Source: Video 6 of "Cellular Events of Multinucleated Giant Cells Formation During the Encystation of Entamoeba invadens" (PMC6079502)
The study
The authors starve the reptilian parasite Entamoeba invadens (strain IP-1) in diluted, glucose-free medium (LG) at 25°C to induce encystation. They use microscopy to study rare multinucleated giant cells (MGC) that appear in these cultures, including their behaviour, motility and nuclei.

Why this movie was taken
It is one of several time-lapse recordings of the behaviour of live MGC. Cells from encystation culture are seen in transmitted light on an inverted microscope, in a single greyscale panel with no fluorescent marker visible. For live imaging, aggregates were generally dispersed with galactose and the culture diluted. The field contains MGC, trophozoites (the uninucleate motile stage) and cysts (the chitin-walled stage). This series probably shows cells compressed between slide and coverslip, but the caption does not say so. The printed clock runs from 00:00 to 33:10, apparently minutes:seconds, with about 10 s between distinct frames. No scale bar is visible in the frames shown.

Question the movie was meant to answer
How do the giant cells behave over about half an hour, and do their shape, size or number change?

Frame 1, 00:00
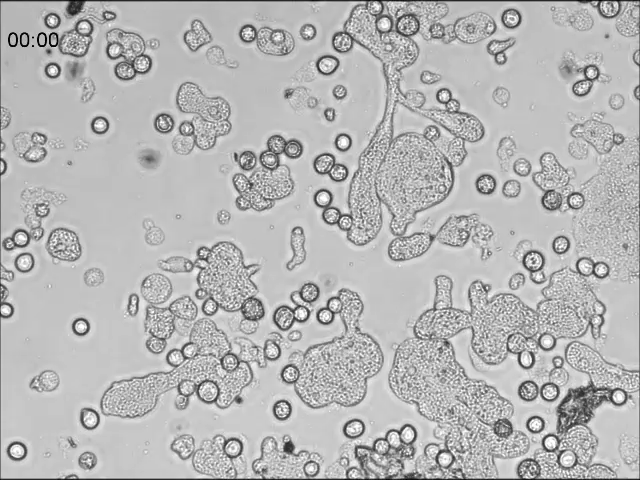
Starvation is pushing this *Entamoeba invadens* culture into encystation, but not every cell has taken the same route. Normally a motile, uninucleate trophozoite rounds up, stops feeding, builds a chitin wall and divides its nuclei to make a four-nucleate cyst. Many cells here look committed to that path: they are small, round and sharply refractile, as expected of walled cysts, although rounded precysts would look similar. Smaller irregular or elongated cells are probably trophozoites, and some pale, ragged ones may be dying.

The giant cells stand out as lobed, flattened, granular bodies many times a cyst's area. Their nuclei cannot be counted in transmitted light, so calling them multinucleated rests on the study's other work. Amoebae move by actomyosin contraction driving cytoplasm into blunt pseudopods, and the broad lobes suggest the giants retain this machinery and have no rigid wall. One giant in the upper field is drawn into a thin cytoplasmic strand between bulkier parts, and another carries a bulb on a narrow neck. Either could be a stretched single cell, a cell pulling apart, or partners joining; one frame cannot decide. The next half hour tests whether giants crawl, fuse, or shed fragments, changing their size and number.

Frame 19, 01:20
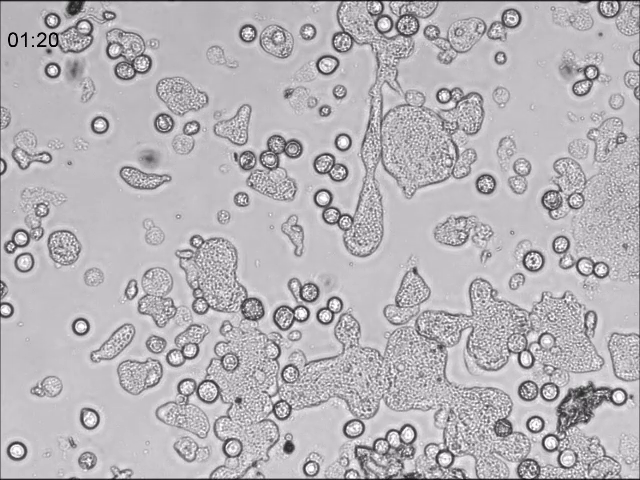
The giants are crawling and reshaping within seconds, so their cortex is soft and contractile while the walled cysts beside them stay put. The long lower-left giant has withdrawn its tongue and sent its bulk the other way, probably by actomyosin squeezing cytoplasm into new lobes. Smaller amoebae crawl out of the clusters; one travels several cyst diameters, so some apparent lobed bodies were cells in contact.

The stretched upper giant now favours the "pulling apart" reading. Its side strand held until about 01:10, then gave way, leaving a pointed stub and a compact, separate body. Opposing traction by the two ends probably broke it, with no sign that mitosis was involved. The main strand is still intact but pinched, above a teardrop-shaped end.

The two large lower giants met within about 20 s, yet a boundary still seems to separate them: contact, not demonstrated fusion.

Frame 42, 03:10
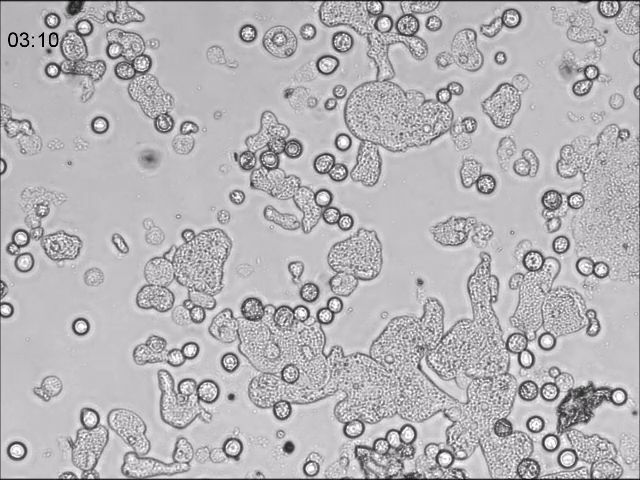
The stretched upper giant has now come apart, confirming the pulling-apart reading: one body became at least three. Between 01:40 and 02:00 the strand parted near its upper end. The parent's stub shortened while the freed strand shrank into a spindle, as expected of a tensed actomyosin cortex. A thread still tied the spindle to the teardrop end at 02:30, but had broken by 02:50. Both pieces then became blunt and changed shape, and the former teardrop crawled away, so their membranes probably resealed. No cleavage furrow or mitosis is evident; this looks like traction-driven cytofission, though whether each piece inherited nuclei is unknown. The neighbouring rounded giant moved into the vacated space, touching the stub and the middle fragment.

Below, the left giant moved against the long one within about a minute. An outline still divides them at 03:10, so they are probably abutting or overlapping. Touching alone has not produced demonstrable fusion, whereas stretching has increased the number of bodies and reduced their size.

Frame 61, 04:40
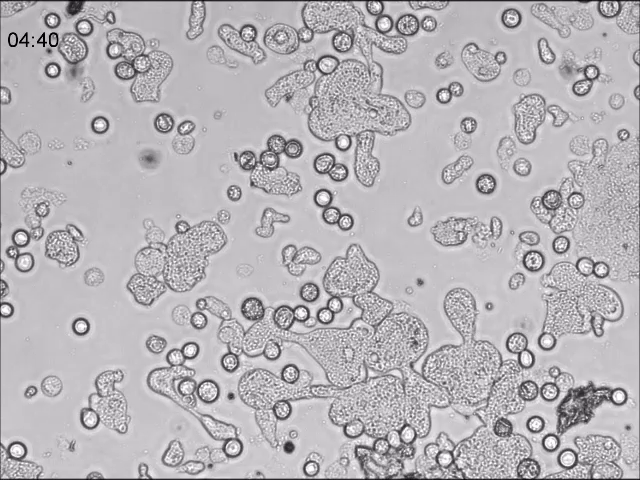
The lower giants are redistributing cytoplasm between lobes faster than they are joining or dividing. The right-hand one converts its upright arm into a balloon: from about 03:50 the tip swells while the base narrows to a neck, as expected if cortical contraction squeezes the base and drives cytoplasm outward. The neck still holds at 04:40, so no fragment has been shed here. The small amoeba that leaves the arm's tip had already been lying against its side, so it was probably a trophozoite rather than a bud.

The left giant mass opens into an upper wedge and a lower rounded body, the latter trailing a thin process toward the middle giant. Either overlapping cells have separated or one has been stretched apart. The middle giant's upper lobe likewise becomes a separately outlined body, now wedged beneath the neighbouring giant; budding or prior overlap remain possible.

The upper rounded giant shifts sideways but keeps touching the stub and middle fragment. Boundaries persist wherever contact can be resolved, so fusion is still undemonstrated.

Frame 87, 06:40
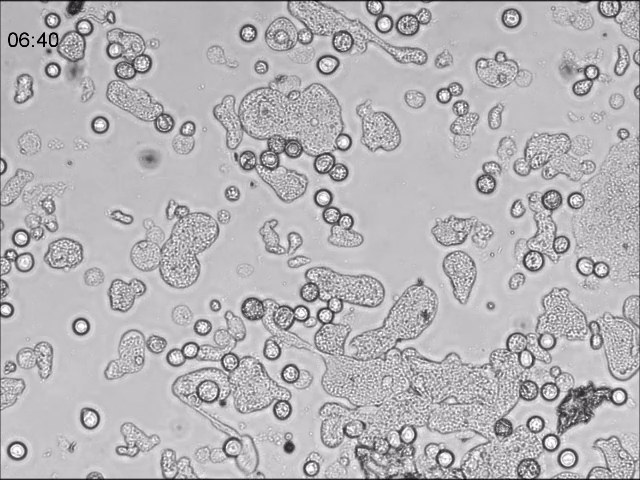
The balloon-shaped arm has completed its separation, so this giant has shed a living fragment. Its neck lengthened and thinned, still held at 05:50, and had parted by 06:20. The freed body then shortened into a teardrop and moved away, suggesting a resealed membrane and working cortex.

Two more stretched processes broke in these two minutes. The lower-left rounded body's process to the middle giant held at 06:30 and by 06:40 had recoiled to a stub. Above, as the large giant crawled off, the uppermost giant's thread broke between 06:10 and 06:20; the small bulb at its end lined up with the middle fragment, and by 06:40 they move as one compact cell. That could be fusion, but the giant had covered their junction, so they may have joined earlier.

The lower cluster is also losing members: the rounded giant beneath which the small body was wedged draws out into a club and crawls outward, and the upper lobed giant elongates free of its neighbour. The rest spread into one broad sheet where some outlines persist and others are hard to trace, so packing, overlap or fusion are all possible. Whether the fragments carry nuclei is unknown.

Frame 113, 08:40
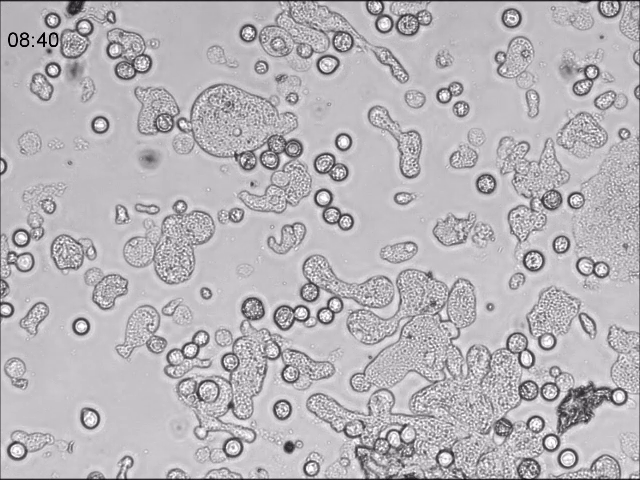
The upper giant is hauling itself together, and its two lobes prove to share cytoplasm: from about 07:00 the trailing lobe empties into the leading one, giving a pear shape by 07:20 and a round body with a small tail by 08:40. Contraction at the rear probably drives the flow, so this looks like locomotion of one cell rather than fusion.

Elsewhere, stretching is preparing more breaks. The free body beside that giant pulls into a dumbbell, the club-shaped lower giant and its lobed neighbour develop narrow necks, and the uppermost giant's tail thins to a thread. All still hold.

The broad lower sheet opens from about 07:30 into separately outlined bodies, so at least some of its lost boundaries reflected packing or overlap. Its long, pale, wedge-shaped giant is rescuing a stretched piece: a round bulb hanging from a thin neck shrinks from about 1.4 cyst diameters at 08:10 to about one at 08:40 as it draws back against the giant, so its cytoplasm probably returns through the neck. The shed balloon fragment crawls back against the lobed giant by 08:00, yet their outlines remain distinct, so contact again fails to show fusion.

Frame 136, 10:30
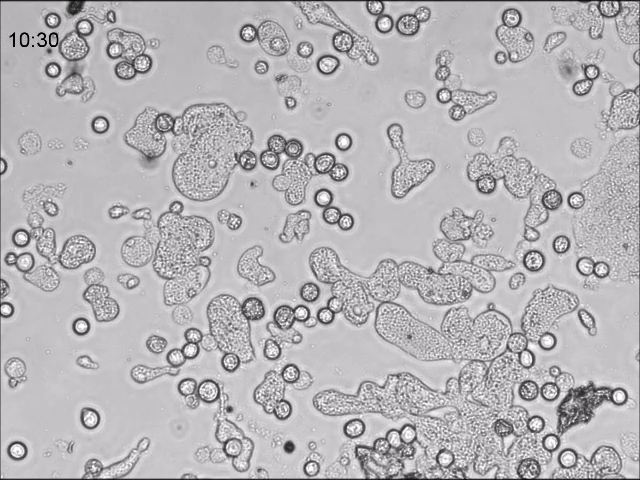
Stretching has now produced two more separations, but not every neck leads to one. The uppermost giant's thread gave way by about 09:00, and its freed end crawled off as an elongated body. The lobed lower giant's neck parted between about 09:20 and 09:50; its lower piece rounded up and by 10:30 lay across the neck of the club-shaped giant. That neck, equally thin, still holds. Two lobes were rescued: the long pale giant had taken its end bulb in completely by about 09:10, and in the lower sheet a stalked bulb stood up until about 10:10, then sank back into its parent. Rupture probably depends on how hard the two ends pull apart before contraction draws the lobe back.

The freed tail piece met the free dumbbell near 09:20, slid along its side and crawled on alone by 09:50, while the dumbbell kept its place and its neck. Both outlines stayed visible throughout, so this was contact without fusion.

The upper giant has reversed, pushing a broad new lobe out of its rounded mass, as expected of one cell repolarising its cortex.

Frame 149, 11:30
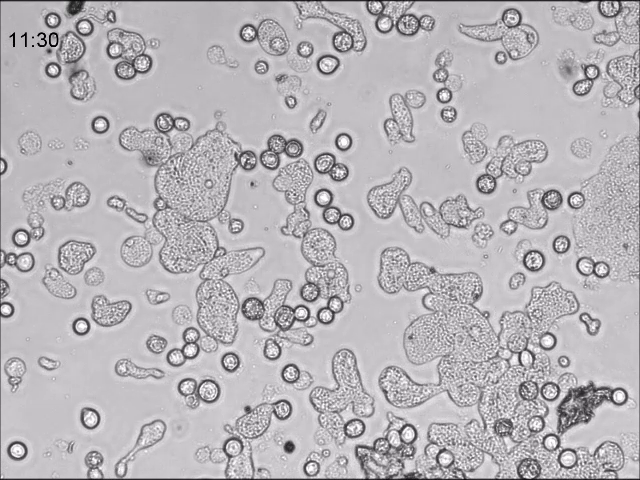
Pulling apart is now breaking necks that had resisted it, while the largest bodies pack together again. The club-shaped giant's neck, still holding at 10:30, thinned to a thread by 11:00 and parted by 11:10; one piece rounded up within seconds and the other became a compact lobed body, as expected when a tensed cortex recoils and the membrane reseals. The lower sheet's outer lobe, held by a narrow link until about 11:10, came free by 11:20 and extended a new arm.

The free dumbbell lost its smaller end during a visit by another cell. An elongated amoeba reached its shoulder at 11:00, lay across the neck at 11:10 and pressed beside the small bulb at 11:20; by 11:30 the bulb was free, well apart from the main body. That neck had held for about three minutes, so the visitor may have helped, as neighbours do in dividing *E. invadens* (PMC6562445), but the timing could be chance.

The upper giant has finished reversing into a pear shape that now touches the giant below. The long pale giant has shortened over its neighbours, and at 11:30 a clear-tipped lobe starts from its upper edge, probably a new front; fading boundaries there do not demonstrate fusion.

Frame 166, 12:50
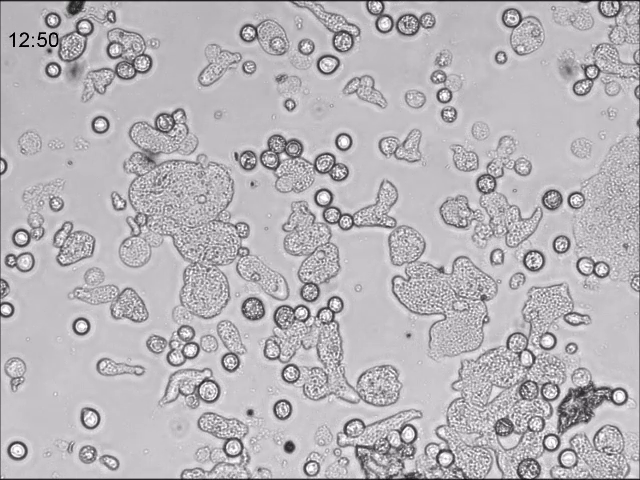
Traction is still breaking giants apart, but necks can also be rescued. The lower sheet's rounded outer lobe kept its link while the neck lengthened through 12:20, then came free by 12:30. Its stub shrank into a small bulb and was absorbed into a compact body by 12:50, again suggesting cortical recoil and membrane resealing. The dumbbell at lower left did the opposite: by 11:50 it had drawn its tail in, and it crawled onto a cyst as one cell, so it probably lost grip at the rear before its neck could break.

The long pale giant is changing direction. The clear-tipped lobe that began at its upper edge fills with granular cytoplasm through 11:50, and by 12:00 it joins the pale former front through a bent arm containing a light vacuole. So the 'lobed' and 'pale' parts of this detached group look like two ends of one repolarising cell, with other giants lying against it. The small lobed giant beside them has moved off on its own.

The upper-left giant released its pointed end and spread the other way, remaining outlined against its neighbour. The three-armed giant is stretched toward the cysts, still unbroken.

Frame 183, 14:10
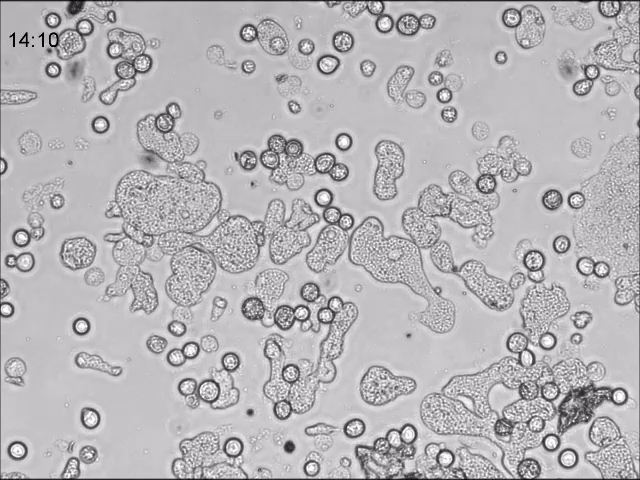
The long pale giant is committing to its new front, so what could look like two cells merging is better read as one cell moving its contents. Its light vacuole sits in the bend at 12:50 and lies in the upper lobe by 13:40, carried with the cytoplasm as the sides straighten. The old pale front then shrinks to a fan on a narrowing neck while the upper end broadens, as expected if contraction at the rear drives the flow. Because the two parts were already continuous before they looked seamless, no fusion is needed.

Pulling apart continues beside it. The right-hand giant stretches into a dumbbell by 13:30, leaving a small body and a larger elongated one. By 14:10 they almost part, but a dark particle at the junction hides whether a thread survives.

The three-armed giant is simplifying rather than escaping: one foot shrinks to a small knob while the left arm fills out, so by 14:10 it is an upright column against the cysts joined by a narrowing neck to a rounder bulk. In the lower-right cluster, a broad lobe pushes outward while others stretch around a widening gap, so protrusion and tension are building there.

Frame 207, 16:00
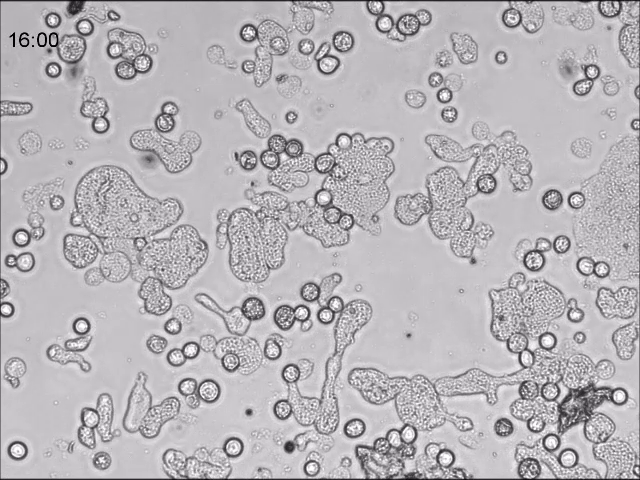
The long pale giant keeps itself whole, because contraction drains its fan into the cell instead of breaking it off. The fan shrinks to a bulb by about 15:00 and to a small tail by 16:00, while the cytoplasm advances into a scalloped front among the cysts. A neighbour it overran seemed to merge near 15:00, then regained its outline, as overlap would predict.

The neighbouring dumbbell was still tethered at 14:10: its pieces stayed drawn to a point at the particle until 15:20, then were apart by 15:30. The smaller piece moved off with the particle on its tail; the larger pulled back against a ragged giant.

In the lower-right cluster, the lobe beneath the gap freed its far end by about 15:30, opening the loop. The rounded fragment shed from the lower sheet, coarsely granular and by now pear-shaped, has crawled onto that lobe. Nearby, the formerly three-armed giant has become a tall dumbbell: its remaining foot was taken in by about 15:20 and its waist is thin but unbroken.

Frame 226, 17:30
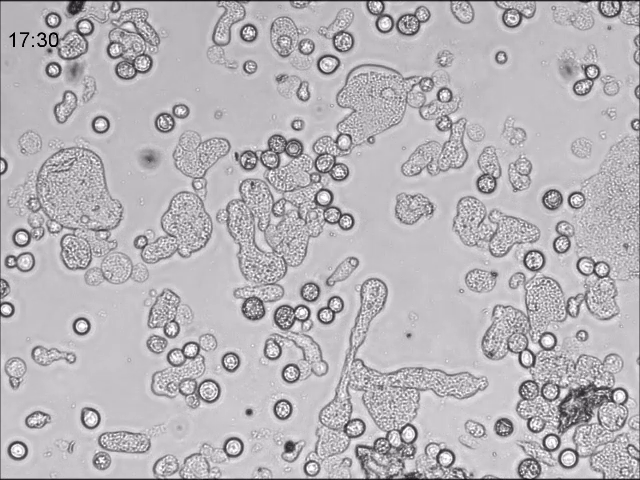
The long pale giant now commits to one direction and crawls out of the cyst cluster as a single cell. Its several front scallops gave way to one broad, smooth lobe by 16:30, and its granular cytoplasm followed until the whole cell had moved clear by 17:30. Competing pseudopods probably yielded to one dominant front while the rear contracted.

In the lower-right cluster, the middle giant's tail stretched into a thread, then broke by 17:10, freeing a small bulb. The rightward arm became a separate cell: a clear gap divides its near end from the cluster from 16:40 to 17:20, and it released the cysts at its far end by 17:20. It then crawled back, and at 17:30 its outline runs without a visible gap into the pear-shaped fragment lying on the middle giant. Two bodies that were plainly apart now look like one, so this is a fusion candidate, though overlap could look the same. The upright dumbbell's waist is thinner but intact.

Contacts also loosened: the stacked giants slid apart by 16:30, the particle-bearing fragment moved off, and the upper-left giant withdrew its tail and left its neighbour.

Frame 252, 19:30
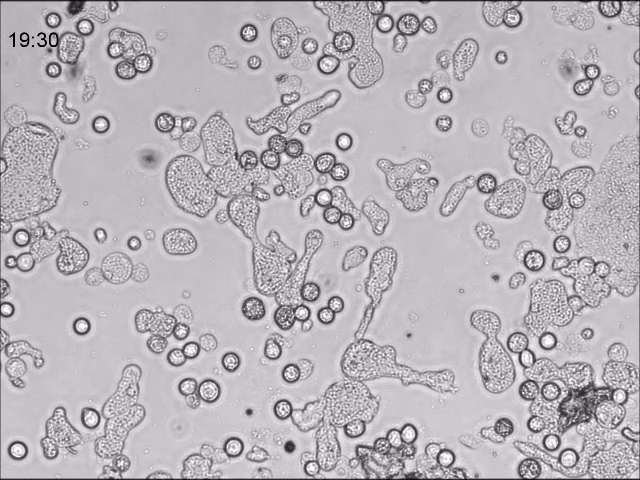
The fragment and the freed arm now behave as one cell, the best evidence for fusion so far. A smooth neck joins them from 17:40 and survives stretching until 18:50; then it widens by 19:10, and the arm's finely granular cytoplasm drains into the coarsely granular fragment, leaving a thin tail by 19:30. Mere contact would not be expected to let one body empty into the other, although membranes cannot be resolved here. The middle giant beneath has rounded up behind its own outline.

Traction has finally parted the upright dumbbell. Its waist held through 19:10, with neighbours pressed against it, then gave way by 19:30, leaving the upper piece with a beaded, still-retracting tail.

A second candidate lies beside the lower-right cluster. A rounded body, probably the particle-bearing fragment, lay just above a pear-shaped giant at 18:30, was joined to it by 18:40, and at 19:30 forms the top of a smooth dumbbell. No cytoplasm is yet seen passing between them.

Below the central cysts, one giant holds a narrow neck and its neighbour grows a stalked bulb, both unbroken. The large pale giant's thin tail shrank back and was replaced by a rounded lobe.

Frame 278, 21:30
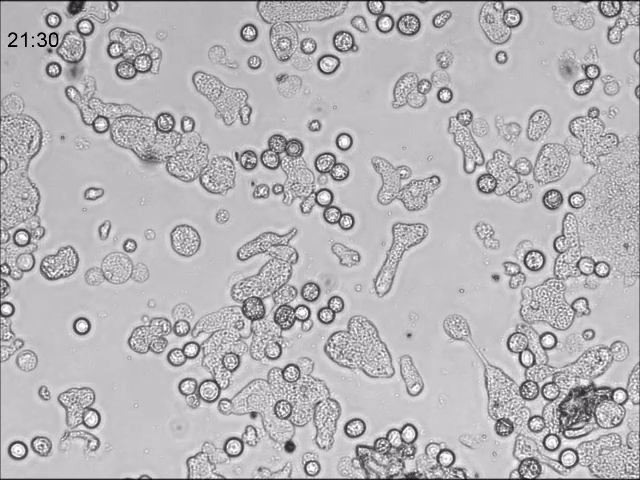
The joined giant has completed its merger into one compact cell. It drew in the arm's last tail, passing through a heart shape to an oval at 21:30; its projected area is now about 90% of the two bodies before they met, and coarse and fine granules lie in one outline. Fusion fits this better than overlap. A slender amoeba reached it near 20:50 and left by 21:30, so contact alone still causes no union.

The second candidate is being pulled apart. Another amoeba touched its bulb at 20:50 and slid off past the neck by 21:10; the waist, already lengthening from 20:40, became a long, unbroken thread by 21:30. Opposing traction could draw shared cytoplasm out like this, although an adhesive tether remains possible.

The two lower giants show both outcomes of stretching. The narrow neck parted by 19:50 and its upper piece recoiled toward the stacked giants, whereas the neighbour's stalked bulb was drawn back into its body by about 20:30. The freed upright piece absorbed its beaded tail and spread a new front. Below, an arriving giant merges visually with the rounded giant; overlap could equally explain this.

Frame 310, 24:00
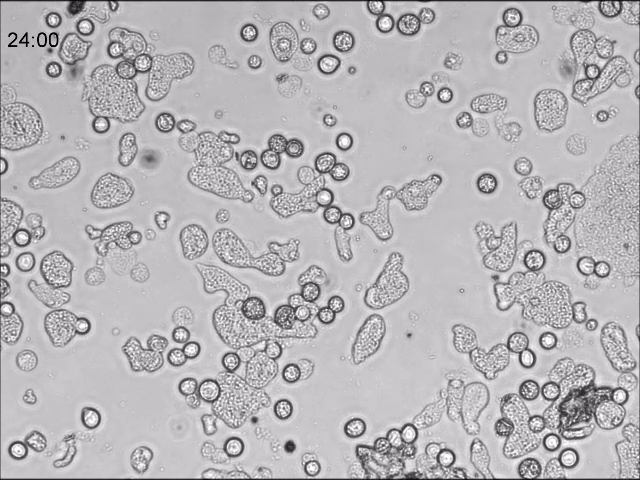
Traction has broken the fusion candidate's thread, which was gone by 21:50. The bulb's short tail was absorbed within half a minute and the bulb later crawled as an oval cell, so its membrane probably resealed. The rupture doesn't settle whether the pair had truly fused or was only tethered.

The central cluster shows how easily packing imitates fusion. Its stacked giants spread into one almost seamless sheet by 22:20 to 22:40, then opened by 23:10 into at least three outlined bodies, one of which crawled off toward the upper cysts. Overlap is likelier than fusion followed by such rapid splitting. The heart-shaped giant meanwhile flowed among the cysts and now curves beneath them, touching a wedge-shaped member of that sheet.

The left-edge giant's waist narrowed until about 23:10, and its halves now look separate, though they could connect beyond the field. The upper-left chain also dispersed, its members crawling apart: their contact was adhesion or crowding, not a lasting union.

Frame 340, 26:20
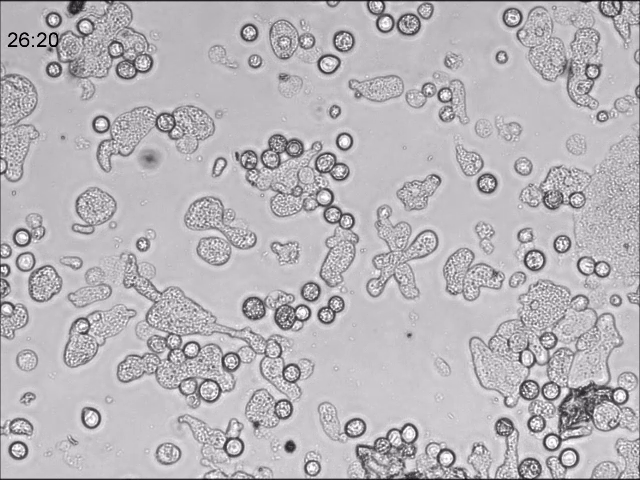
The heart-shaped giant is now crawling away from the cysts, turning the arm it had spread beneath them into a trailing tail. Its granular cytoplasm gathers in the bulk from about 24:20, while the arm thins to a strand still unbroken at 26:20, probably because its far end stays anchored as the body pulls away. The wedge-shaped neighbour lay over this giant, then left as a separate cell by 26:20, so that was overlap. An irregular amoeba that crawled down now touches the giant's shoulder, so that apparent new arm is probably a contact.

The two elongated giants met near 24:20, then parted, one moving among the cysts. The other bent into a V and pressed one arm against the stalked amoeba by 25:30; a slender amoeba crawled in across its base at 26:10, and the three now form a many-armed star. Each arm can be traced to one of these bodies, so crossing explains the star better than fusion.

The dumbbell's neck has held throughout, and the oval giant that pressed against it has withdrawn and rounded up. Lower-right giants have packed into a sheet in which several boundaries remain visible.

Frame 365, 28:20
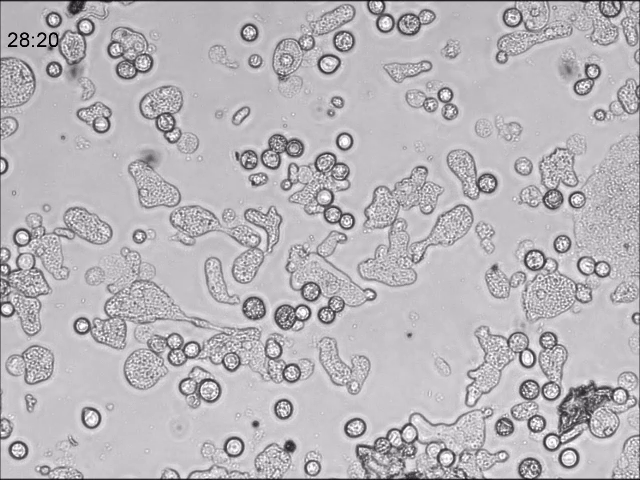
The giants are separating mainly because packed cells crawl apart, which favours overlap over fusion in several clusters. The star came apart as the slender amoeba slid off, leaving by 27:00 a long-stalked club and the stalked amoeba against its side. A large, smooth giant from the lower-right side then swept across the club between 27:20 and 27:40 and crawled on toward the central cysts, reaching them by 28:20. The club's stalk survived this crossing and is now shortening into the body, so being run over does not by itself sever a strand. The lobed outline beside the club's tail at 28:20 probably includes the stalked amoeba. The lower-right sheet likewise opens into a rounded giant and several crawling bodies.

The amoeba at the heart-shaped giant's shoulder slid along its flank and left, confirming mere contact. The giant's bulk has moved further from its anchored end, stretching the tail, but the strand survives, probably because cytoplasm and cortex yield gradually under traction. The dumbbell's neck also grows longer and thinner without breaking, even after another amoeba crossed it.

Beneath the heart-shaped giant, a round body now lies apart from the spread mass among the cysts; division and prior overlap both remain possible.

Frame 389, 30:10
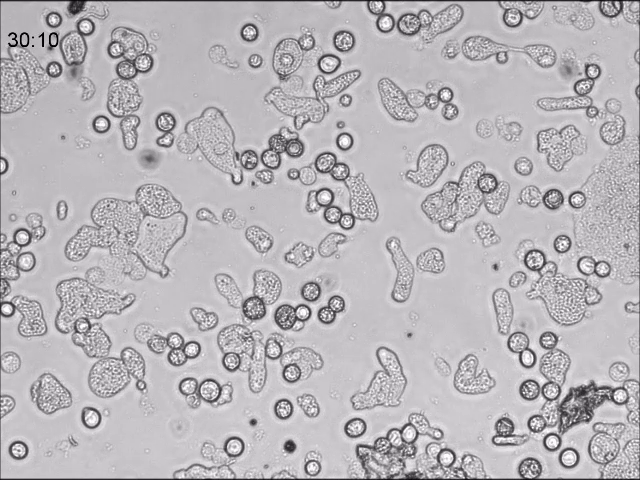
Both long-held necks have finally broken, each with another cell alongside. The dumbbell's neck held at 28:30, as an elongated amoeba crawled up against the larger half near the neck, and was gone by 28:40; the larger half rounded into an oval cell that met a lobed giant. The heart-shaped giant's tail first lost its anchorage, its far end drawing out of the cyst-associated mass as a spindle. A slender amoeba lay along this tether at 29:30 and a smooth, flattened giant crossed it at 29:40; by 30:00 the tether was gone, leaving a short tail, and the small lobed body nearby is probably the freed end. Neighbours may help cut such bridges, as reported in dividing *E. invadens* (PMC6562445), but both necks were already stretched thin, so traction alone could suffice.

The flattened giant had crawled from the lower-right cluster, covering over fifteen cyst diameters in about two minutes, so large size does not prevent fast, directed locomotion. It now presses against the upper-left group, but its outline persists, favouring overlap over fusion.

Another giant is repeating the cycle: the elongated cell at upper right became a dumbbell by 29:10, and its thin neck still holds.

